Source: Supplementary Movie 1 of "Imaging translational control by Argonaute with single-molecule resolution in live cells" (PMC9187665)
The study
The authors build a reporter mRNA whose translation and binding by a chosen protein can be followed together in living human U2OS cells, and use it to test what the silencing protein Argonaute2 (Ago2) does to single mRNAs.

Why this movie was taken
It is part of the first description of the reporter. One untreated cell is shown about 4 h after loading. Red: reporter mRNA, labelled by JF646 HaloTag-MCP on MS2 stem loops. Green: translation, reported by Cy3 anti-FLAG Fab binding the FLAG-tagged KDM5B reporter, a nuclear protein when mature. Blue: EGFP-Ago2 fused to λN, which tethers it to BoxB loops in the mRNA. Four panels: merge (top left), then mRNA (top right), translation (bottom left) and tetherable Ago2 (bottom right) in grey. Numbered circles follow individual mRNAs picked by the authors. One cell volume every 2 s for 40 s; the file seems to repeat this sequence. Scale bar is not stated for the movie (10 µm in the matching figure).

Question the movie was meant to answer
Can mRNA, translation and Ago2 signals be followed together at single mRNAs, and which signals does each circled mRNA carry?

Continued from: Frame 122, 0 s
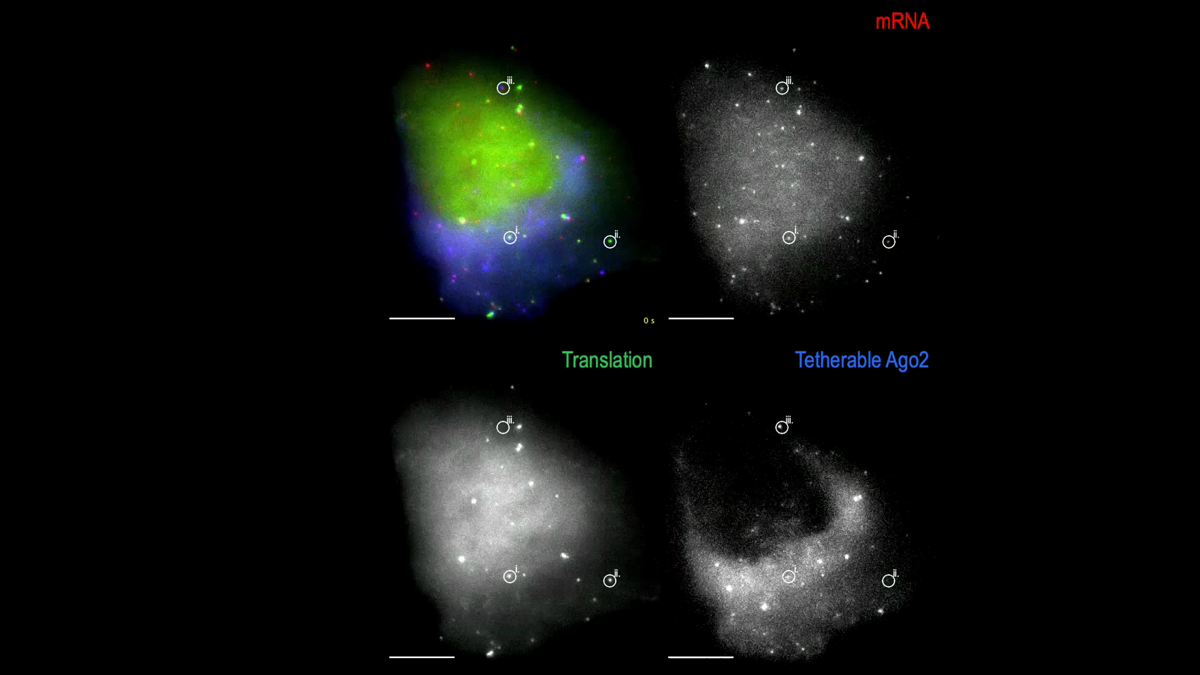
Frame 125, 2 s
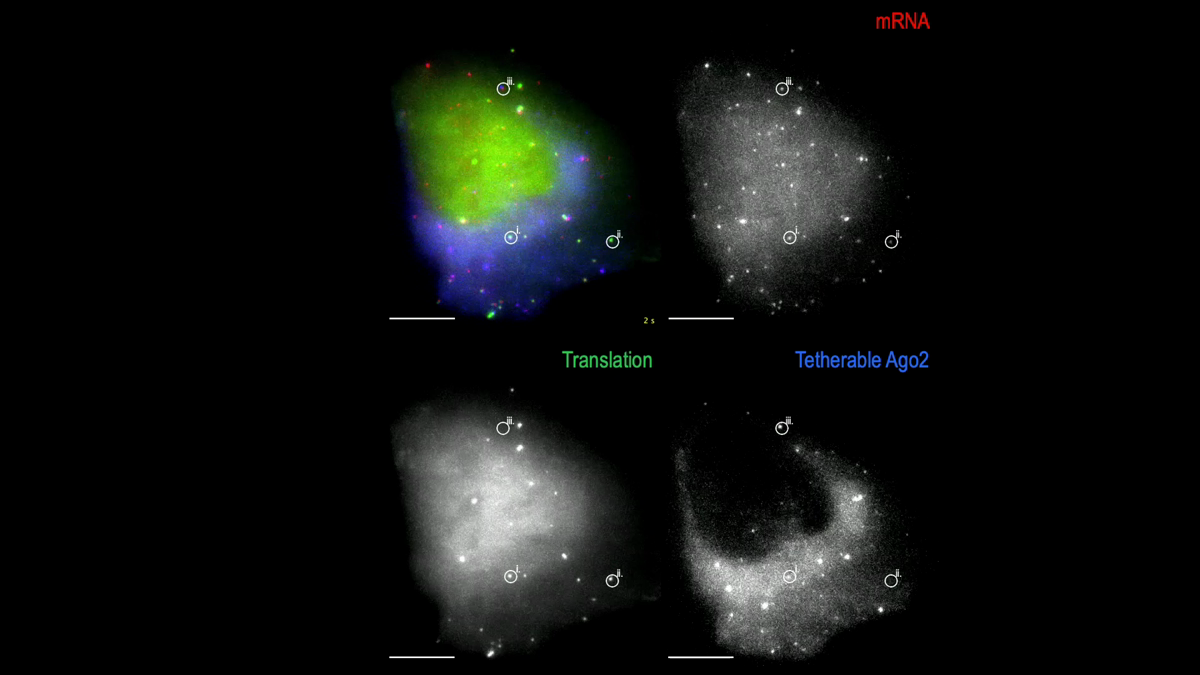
This is the opening 2 s replayed, so the circled transcripts add no independent evidence: i is translating with weak Ago2, ii is translating without detectable Ago2, and iii carries Ago2 without detectable translation.

The translating pair near iii does add something. As its two nascent-chain spots close into one, the Ago2 focus overlapping them roughly doubles in strength and becomes distinct. It sits on the brighter of the two mRNA spots. That transcript may carry Ago2 while translating, or may be a silent Ago2-bearing copy beside translating ones, since a spot this bright could hold more than one mRNA. The brightening need not mean new binding: over the lower nucleus, another Ago2 focus sharpens in place from haze on its mRNA, as a small focus shift would produce.

Nearer i, the translation spot beside the Ago2-bearing mRNA is drawn out toward that mRNA at 0 s but more compact by 2 s. The extension need not belong to the Ago2-bearing copy; it probably comes from the weakly translating third transcript of that row, superimposed on it here.

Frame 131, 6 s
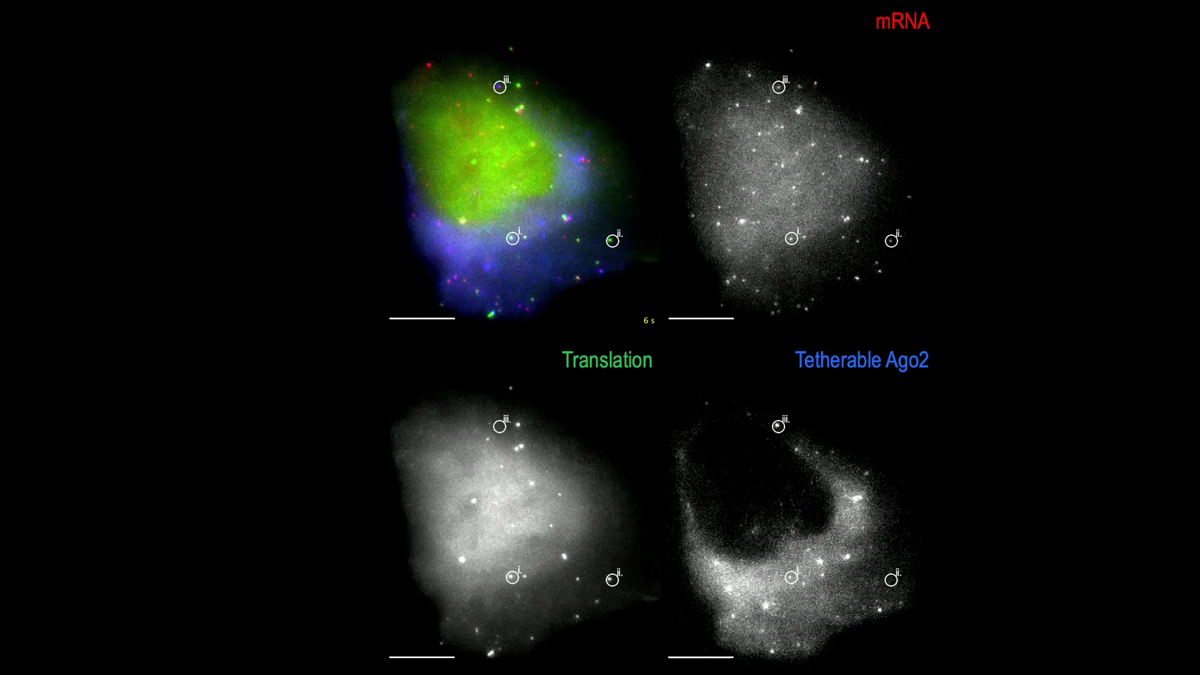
An Argonaute signal on one reporter is less constant than on iii. On the mRNA at the lower cell margin nearest ii, the Ago2 focus is strong at 2 s, weaker by 4 s and weaker still at 6 s, while the mRNA spot stays almost in place. Some Ago2 may have left its BoxB loops, but a slight change of focus would also dim it, and the later shared movement shows that some Ago2 remains tethered. Bleaching is unlikely, because the focus is about as strong again by 24 s.

A translating mRNA a few micrometres away moves about 1 µm inward (if the bar is 10 µm) with its nascent-chain signal, without clear Ago2. If this is the copy that later advances outward along the margin, the reversal makes passive diffusion likelier than the directed transport I left open.

The circled states are replayed unchanged: i translation with weak Ago2, ii translation without detectable Ago2, iii Ago2 without detectable translation.

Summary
Single reporter mRNAs wander through this U2OS cell carrying different combinations of polysomes and λN-tethered Ago2. Nascent FLAG chains bind Fab on translating copies; released KDM5B probably supplies much of the nuclear Fab signal, while Ago2 stays mostly cytoplasmic. From 0 to 38 s, i is translating with weak Ago2 that dips at 18–20 s and returns, ii is translating without detectable Ago2, and iii carries Ago2 without detectable translation. Ago2 follows iii from 2 to 12 s, and nascent chains stay with ii as it wanders outward, supporting physical attachment and largely passive motion. An uncircled translating mRNA beside the perinuclear Ago2 foci shifts with both its nascent chains and its Ago2 at 10–12 and 22–24 s. A translating pair near iii separates by 4–8 s, closes by 12 s, separates at 16–20 s and closes again by 24 s. The Ago2 haze over the lower nucleus varies between volumes, probably mainly because focus shifts. The clock then restarts, so repeats add no independent evidence. No translational switch is visible on the circled mRNAs; whether Ago2 repressed iii cannot be told.

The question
The movie largely answers yes: all three signals can be followed together over 38 s, and the circled mRNAs carry three different combinations. mRNA iii carries Ago2 without detectable translation; Ago2 keeps station on it to within about 0.05 µm while it shifts by 0.55 µm at 2–6 s and again by 12 s. mRNA ii carries translation without detectable Ago2, best shown by its outward excursion to 20 s. mRNA i carries translation throughout and an Ago2 spot in all but the 18–20 s volumes; the spot holds its place on the mRNA, so joint occupancy is well supported, though i moves less than 0.5 µm and the spot is weak. The uncircled mRNA whose three signals shift together independently supports joint occupancy. Undetected does not mean absent, and an untreated cell cannot show what Ago2 does to translation.

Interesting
1. Between i and ii, three neighbouring mRNAs differ from 30 to 38 s: the outer two are translating, one strongly and one weakly, while the middle one carries Ago2 and no clear translation. State seems to belong to each transcript rather than the local cytoplasm. The difference is clear; that Ago2 caused the silence is a guess. Follow copies for hours, using λN-free Ago2 and puromycin controls.

2. The translating pair near iii repeatedly parts and rejoins, with an Ago2 focus that stays on its brighter mRNA spot. That mRNA may carry Ago2 while translating, or be a silent copy held beside translating ones. Parting and the Ago2 position are clear; linkage and co-occupancy are uncertain. Track in 3D faster, using two mRNA labels, and add puromycin to test whether polysomes hold them together.

3. Three bright cytoplasmic Ago2 foci below the nucleus hardly move from 0 to 38 s but differ in content: one holds a reporter mRNA spot throughout, one a fainter intermittent spot, and one none. The empty one may be a P-body or Ago2 on endogenous targets; the others may be Ago2-rich clusters that include reporters. The difference is clear; identity is a guess. Image DDX6 or DCP1A, and compare Ago2 mutants unable to bind guides or TNRC6.

